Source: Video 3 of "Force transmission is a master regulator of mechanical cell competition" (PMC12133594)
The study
The authors grow cell types with different strengths of cell-cell adhesion side by side in one layer. They film them and measure forces and stresses, to ask whether differences in adhesion affect how the two populations interact.

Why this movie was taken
It is part of the basic description of the main cell pair. Wild-type MDCK-II cells (dog kidney epithelium) share a layer with MDCK-II cells in which E-cadherin, a cell-cell adhesion protein, is knocked out (E-cad KO). The knockout cells still have cadherin 6 and form weaker junctions. Grey is phase contrast and shows all cells. Green is LifeAct-EGFP, an actin label carried only by the E-cad KO cells; here it serves to tell them apart from the unlabelled wild-type cells. Single panel, one frame every 15 min, printed clock from 0 to 24 hours. Scale bar 100 µm. The text cites this video next to a collision assay, but the frames look like a mixed culture. The substrate is not stated for this video.

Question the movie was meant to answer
When the two cell types share one layer, does the area held by each change over a day, and how do the cells of each type behave?

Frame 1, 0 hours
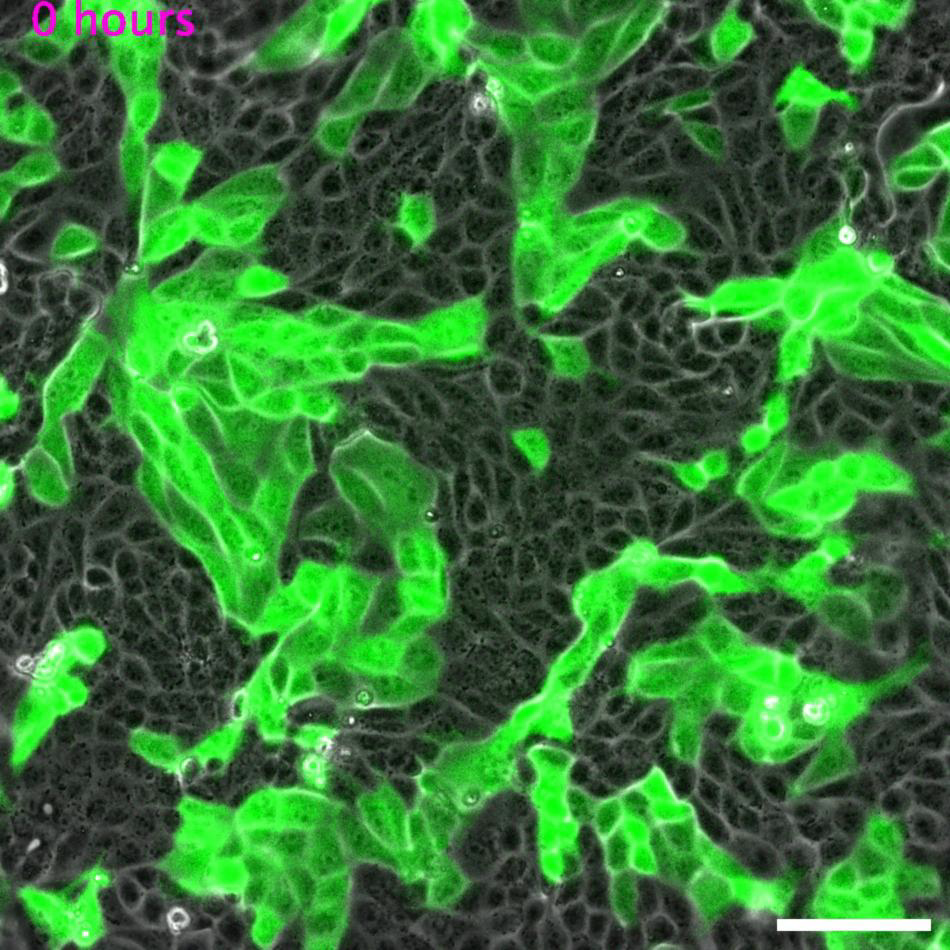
MDCK cells form a sheet by coupling neighbours through cadherin junctions, which link each cell's contractile actomyosin cortex to the next, so pulling and crowding forces pass from cell to cell. Here wild-type cells, with E-cadherin, share one layer with E-cadherin knockouts, which hold together through cadherin 6 and more weakly. With little or no free surface left, either type can gain area only if the other is compressed, displaced or lost, and the movie asks whether the adhesion difference drives such an exchange.

At the start the layer is essentially confluent and the types are interspersed but clustered. Wild-type cells form a continuous cobblestone of small, closely packed polygons. LifeAct-marked knockouts hold a little over 40% of the area as irregular islands, branching strands and a few single cells enclosed by wild-type neighbours. Many knockouts are larger and drawn out along their strands, and several strands converge on star-shaped nodes, which suggests tension along them, though a still frame cannot show force. Other knockouts are compact and bright, probably thicker or higher expressers, since LifeAct brightness alone does not measure contractility. Rounded, phase-bright cells sit on some knockout clusters; they could be dividing, dying or extruded. Which side will gain ground is not yet visible.

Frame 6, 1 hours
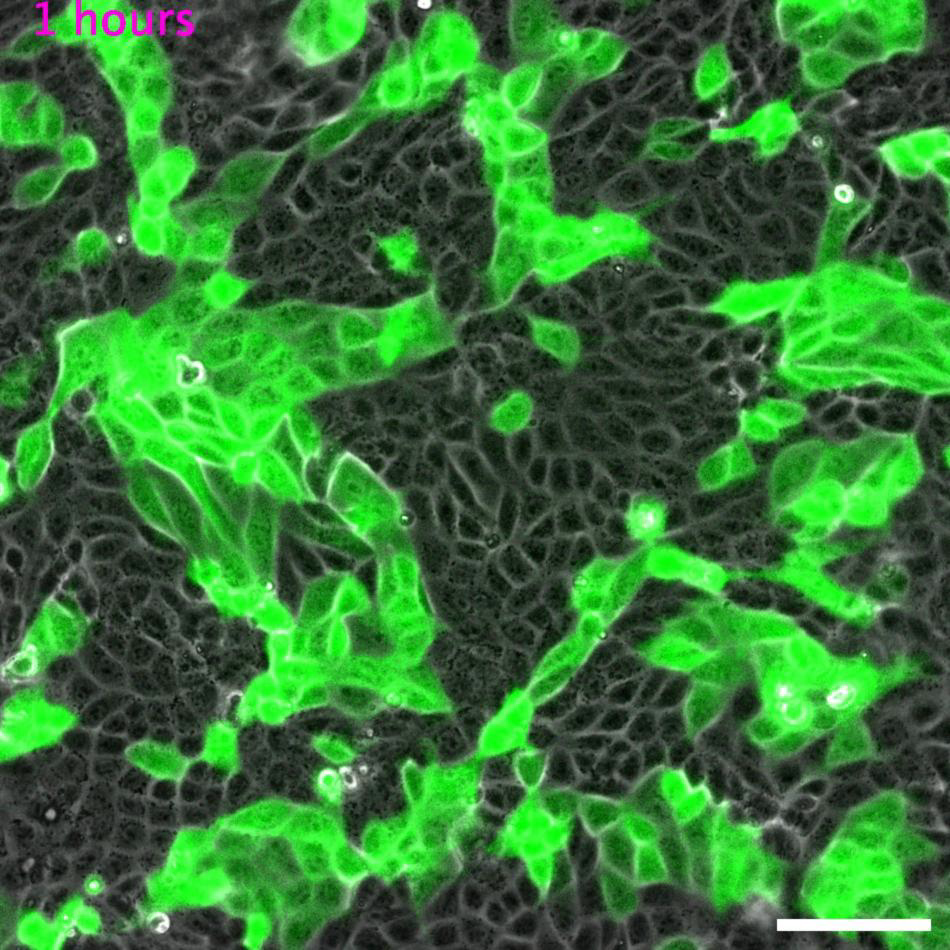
Knockout strands are shortening and coming apart, while wild-type cells keep the layer closed around them. In the diagonal strand, the broad spread cell region at one end narrows over successive frames until only a thin contact joins it to the neighbouring island, and the strand's end draws up into a compact cell. At the other end, the node cell rounds up and separates late in the interval, perhaps to divide or be extruded. Elsewhere, the upper-left strand lets go of its star-shaped node and compacts, and the right-hand node loses its chain of small cells and broadens into a sheet.

Shortening on release supports the earlier idea that strands carried tension. Weak cadherin 6 junctions probably yield as cells contract, although wild-type cells pushing in could also pinch them apart. Compacted knockouts look brighter, probably because they are thicker. Wild-type cells fill the breaks as a continuous sheet, without lasting gaps. The knockouts are fragmenting, but a net loss of area is not yet clear.

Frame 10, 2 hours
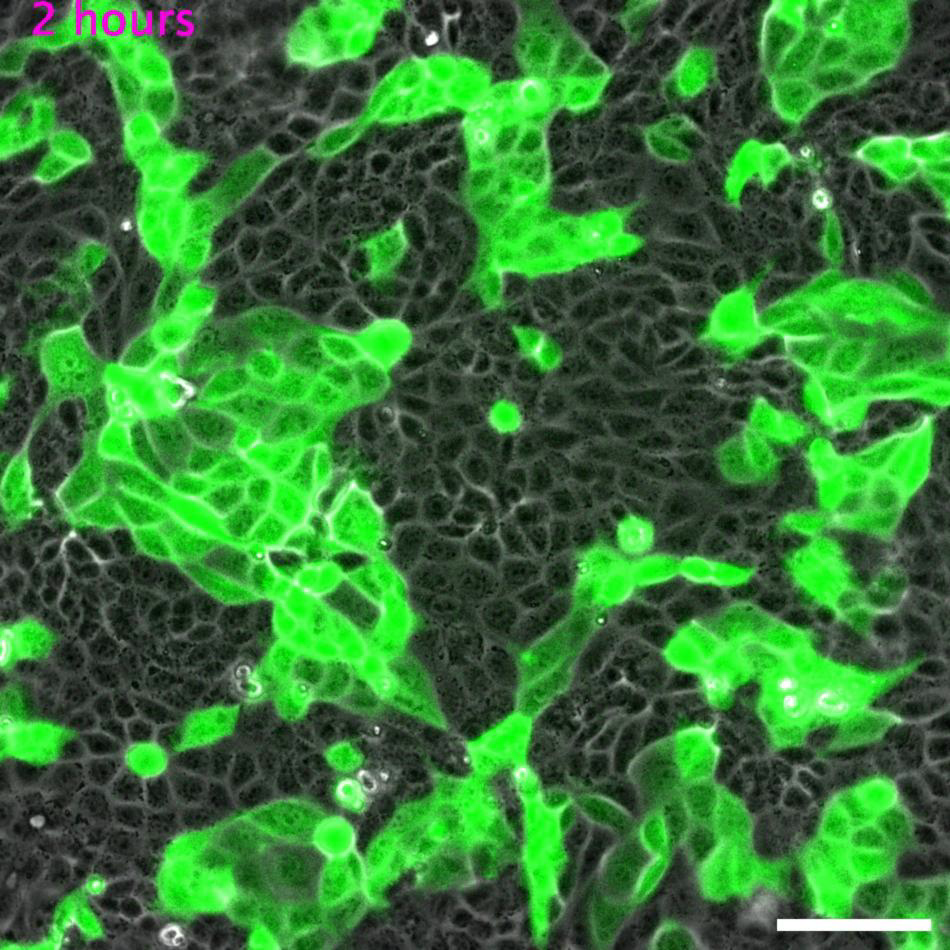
Knockout islands are pulling in locally while wild-type cells take up the space they leave, but knockouts also advance in places, so the exchange is not one-way. In the large left island, elongated cells shorten and rearrange into a polygonal sheet. Its arm facing the central wild-type sheet retracts and ends in a bright, blunt tip, while cells on the opposite side spread outward. Knockouts also close around a small unlabelled pocket, narrowing it to slits. Active contraction within the island or pushing by wild-type cells could produce the retraction; the opposite advance suggests the island is partly displaced as well as compacted.

Fragmentation continues: the diagonal strand's thin contact with its right-hand neighbour breaks early, consistent with weak junctions under tension. Several isolated knockouts round up, and one in the central sheet acquires a bright internal boundary, probably a recent division. The rounded node cell remains undivided and its fate unresolved.

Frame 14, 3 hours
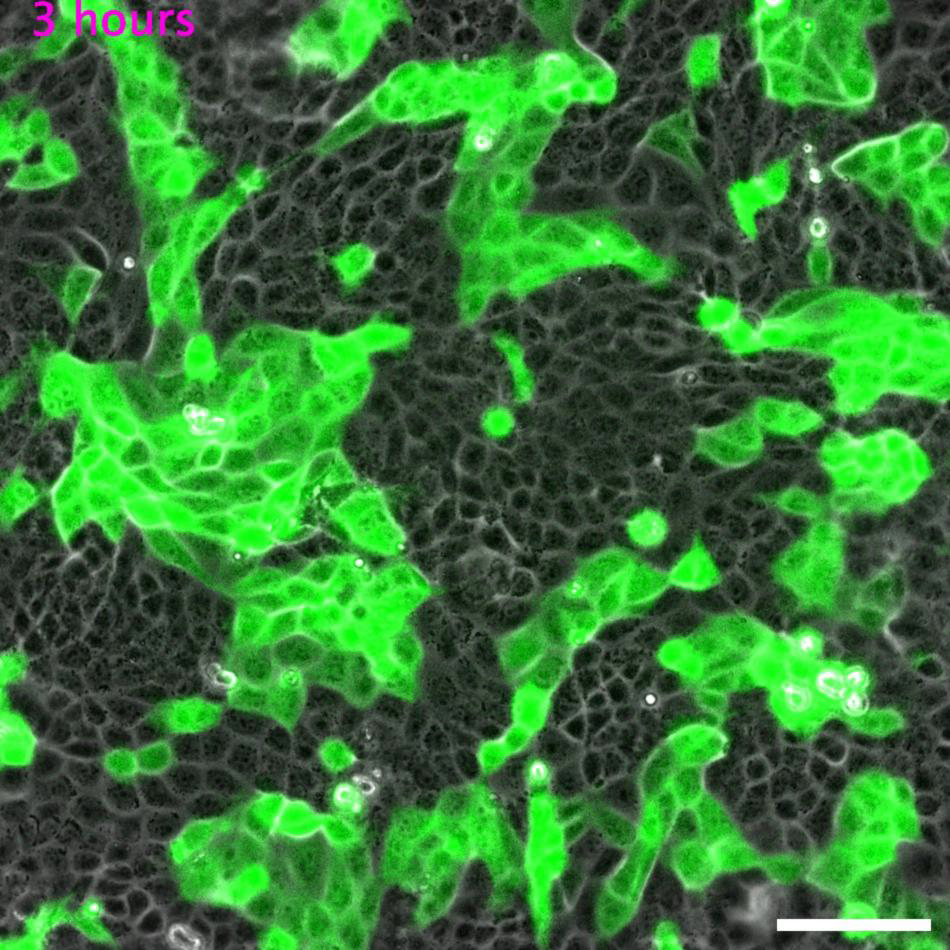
The large knockout island is now tearing at its waist, so the same contraction that compacts knockout clusters also seems to pull them apart. The unlabelled slits did not close, as I implied earlier; they merge into a ragged cleft opening at the island's edge, while a narrow connection persists on the opposite side. Whether thin wild-type cells or briefly bare substrate fill the cleft is unclear. The lower lobe also withdraws its pointed tail, and an unlabelled cell enclosed within it shrinks to a small spot, perhaps squeezed out or covered.

Elsewhere, the lower star-shaped node separates from the island below and compacts, and an angular right-hand island becomes a rounded cobblestone cluster. Yet the central L-shaped island extends its arm into wild-type territory.

Knockouts are still proliferating: a rounded isolated cell in the lower left splits into two daughters. Phase-bright bodies accumulate on the lower-right cluster, probably dying or extruded cells. Knockout loss is therefore partly offset by division, and net change remains uncertain.

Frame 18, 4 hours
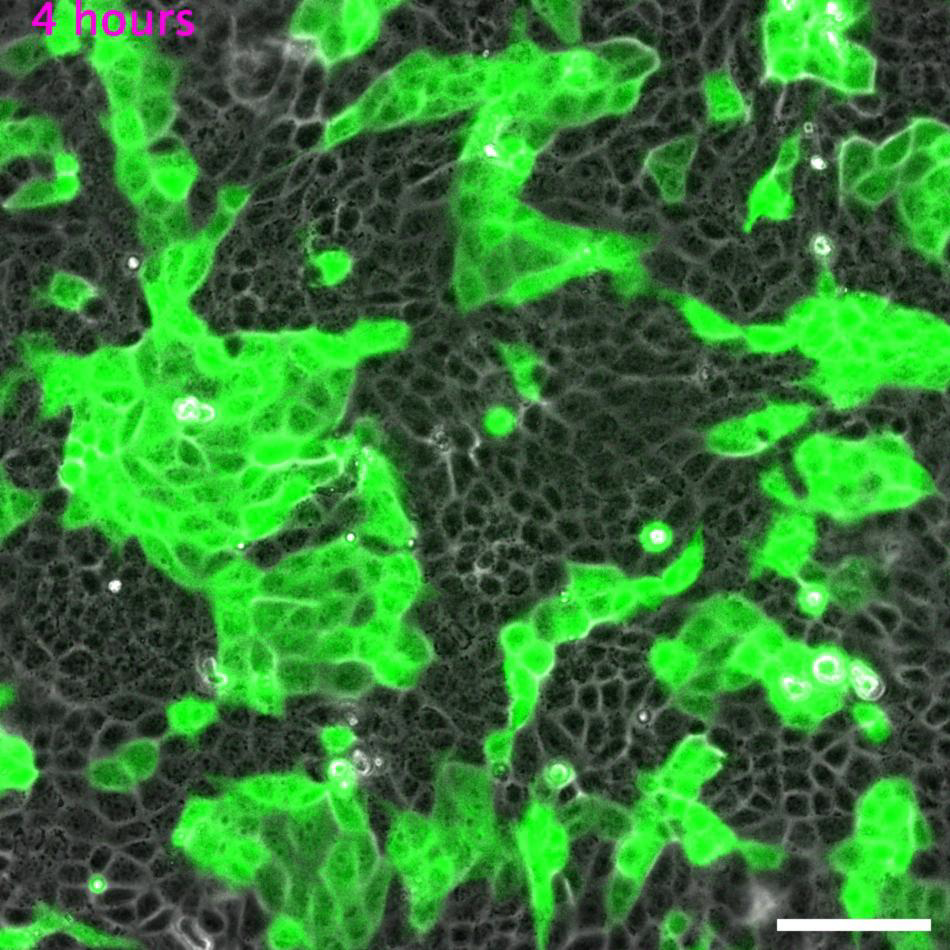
Knockout cells are now rejoining as well as separating, so their weaker junctions remake contacts while clusters contract. The upper-left strand shortens and merges broadly with the large island. In the diagonal strand, the wedge-shaped end cell, previously held by a pinched contact, rejoins its neighbour across a wider front while the strand narrows; wild-type cells occupy the vacated margin. A chain from the right-hand island also reaches toward the central island's arm, nearly bridging the gap. Fragmentation is therefore not the one-way process my earlier notes suggested.

The cleft in the large island persists, now elongated, with knockouts connected at both ends. Rounded knockouts increasingly look dying or extruded: one leaves the lower-right cluster and stays tethered by a thin thread to a compacting neighbour, and an isolated one develops a phase-bright centre without dividing. Yet last hour's two daughters flatten back into the layer. Compaction and probable cell loss continue locally, but knockouts still hold about 43 to 44% of the field, so no net exchange has occurred yet.

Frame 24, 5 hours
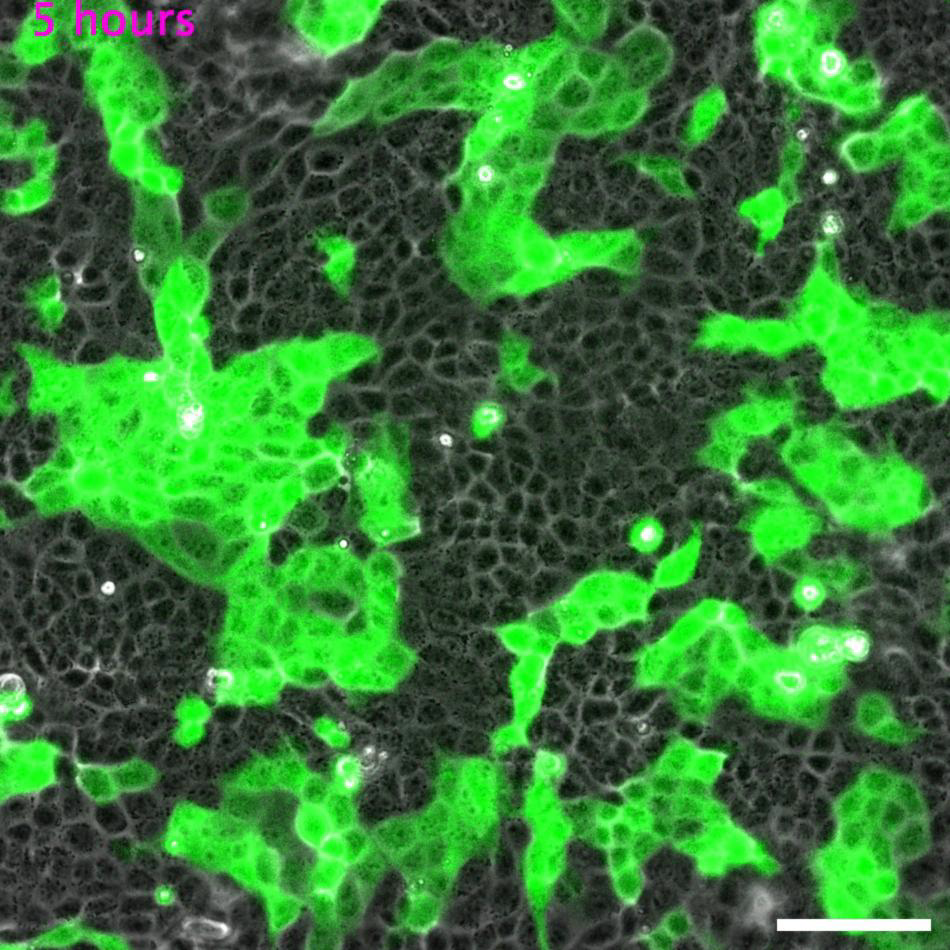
Knockout contacts are failing again under tension, so the rejoining I described at 4 hours was largely temporary. In the diagonal strand, the wedge-shaped end cell pinches back to a point contact while the cells beside it compact. The right-hand island's chain withdraws to a blunt end before bridging the gap, and the central island's arm later shortens too. Wild-type cells occupy the space between them. Cadherin 6 junctions probably form readily but fail to hold when cells pull, although wild-type pushing remains possible.

The large island's cleft widens, almost isolating its right-hand fragment, while the lower lobe rounds up and remains joined through a neck on the opposite side. Polygonal outlines within the cleft suggest unlabelled cells occupy at least part of it.

Knockouts still form sheets locally: the lower X-shaped cluster consolidates with dim neighbours into a cobblestone patch. The tethered round cell loses its thread but stays rounded, consistent with extrusion, though unproven. Reorganisation still outweighs any clear net area loss.

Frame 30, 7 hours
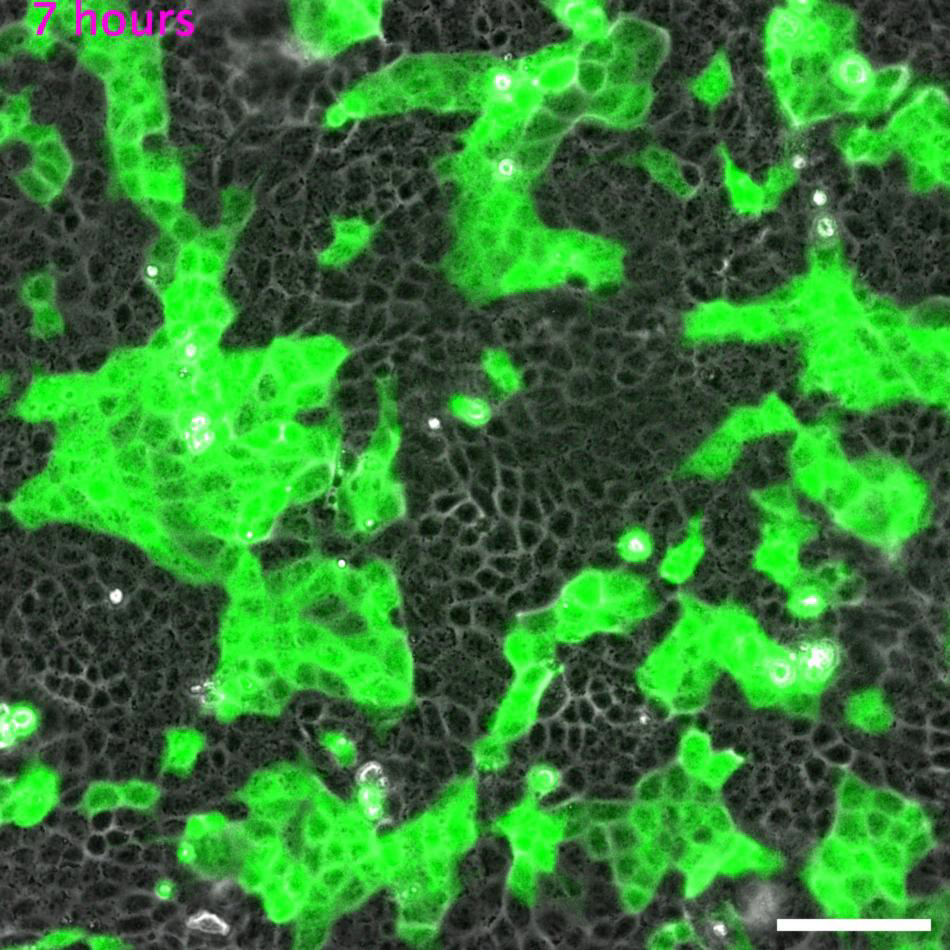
Knockout clusters keep contracting into compact lobes while the links between them thin, and wild-type cells take up the vacated margins. In the large island, the broad neck to the lower lobe narrows steadily to almost a point as wild-type cells advance on its outer side and the dim, stretched knockouts beside it draw in. The lower lobe squares off, its right-hand fragment shrinks, and the upper right arm retracts, yet the left edge still pushes outward. Cell outlines persist in the narrowing cleft, favouring wild-type occupation over bare substrate.

The diagonal strand loses its wedge-shaped end cell completely, and the long spindle below it pulls up into a compact cell. Such recoil fits tension on weak junctions, although wild-type pushing could help thin the necks.

Weak adhesion does not prevent local cohesion: the lower-left knockouts close their dim centre, join their neighbours and form a cobblestone sheet. On the right, one limb of the C-shaped cluster extends into wild-type territory. These gains balance the retractions, so knockouts still hold about 44% of the field, as they did at the start.

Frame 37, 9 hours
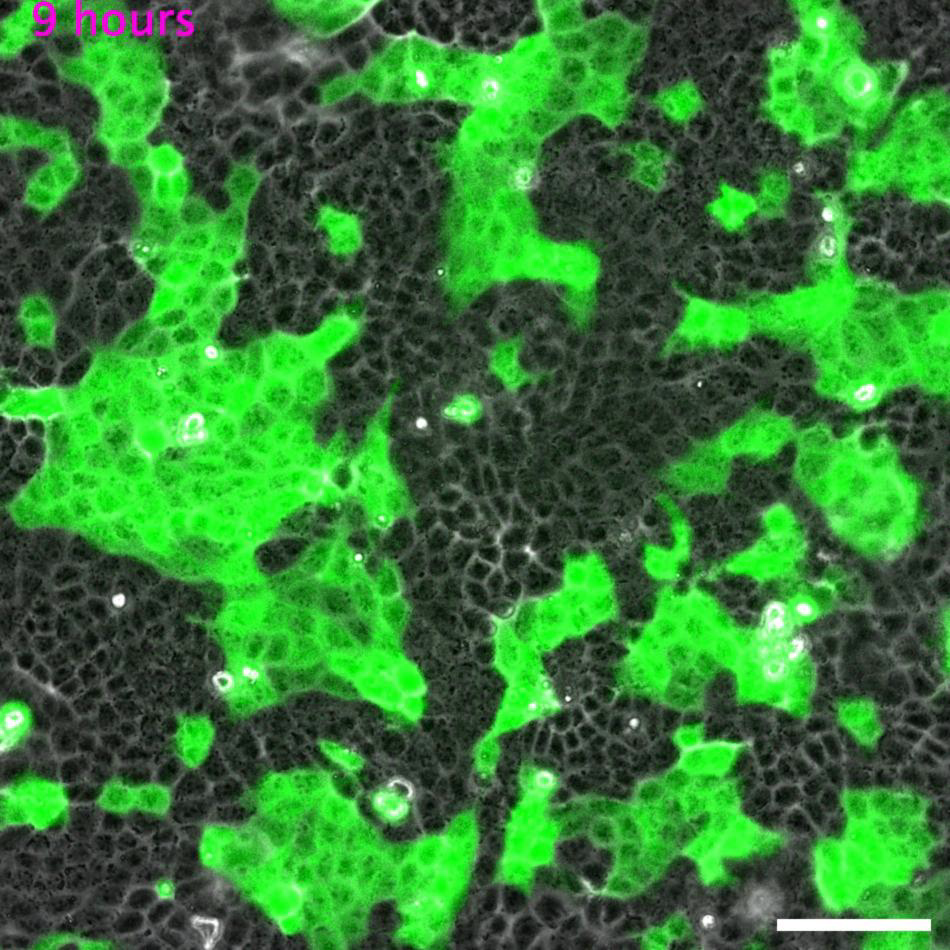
The knockouts lose a cell outright in this interval, giving clear evidence of attrition alongside reshaping. The isolated round cell beyond the diagonal strand's upper end stays bright and rounded until after 8 hours, then collapses within a frame or two to faint specks and is gone by 9 hours. Wild-type cells cover its place without a lasting gap, and the neighbouring knockout extends a curved process. Extrusion or death would both fit. Phase-bright bodies also persist on the lower-right cluster.

The large island did not split at its thinned neck, as its narrowing had suggested: its lower lobe rejoins it broadly, and dim knockouts reconnect the right-hand fragment, enclosing a pocket of unlabelled cells. Cadherin 6 contacts can therefore re-form and hold for at least an hour or so. Meanwhile the island's upper-right corner narrows to a finger, and the right-hand cluster rounds up and separates from its arm. Wild-type cells fill these margins, but knockouts gain as much elsewhere: they hold about 44% of the field, so one lost cell has not yet cost them area.

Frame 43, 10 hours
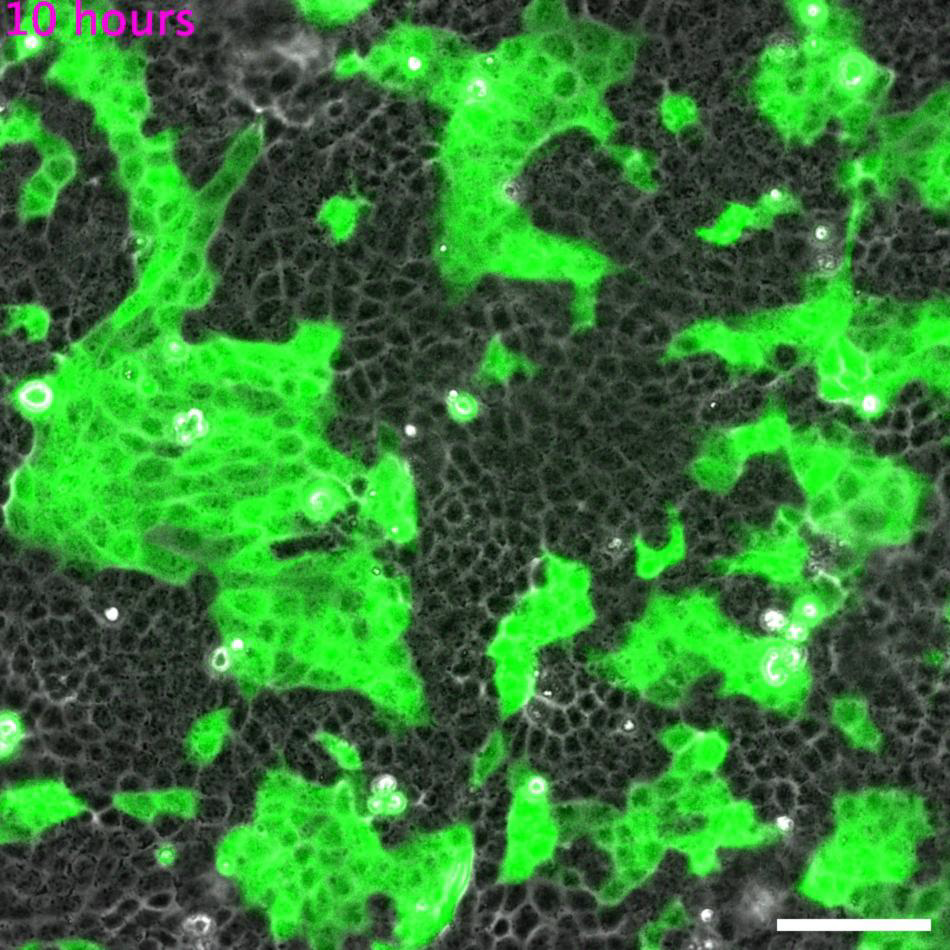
Knockout contacts fail and re-form side by side this hour, so clusters keep changing partners without a clear loss of total area. The large island loses its left-hand arm within about 15 minutes: the arm rounds into a phase-bright cell that stays at the island's edge, either detaching or entering division. The strand above narrows into a slanted stalk of stretched cells while wild-type cells fill the notch beside it, and the diagonal strand sheds its tail as a separate spindle.

Elsewhere, knockouts rejoin. The right-hand cluster fuses again with the arm it had lost, the central island reaches a previously isolated neighbour, and a thin thread links two upper-right islands, leaving rounded bodies over wild-type cells.

Within the large island, the lower lobe compacts and the enclosed unlabelled pocket flattens to a slit, aligned with elongated knockouts around it. Anisotropic stress probably shapes both, though unlabelled cells may also be being covered or squeezed out. A nearby knockout rounds up late, with its fate open.

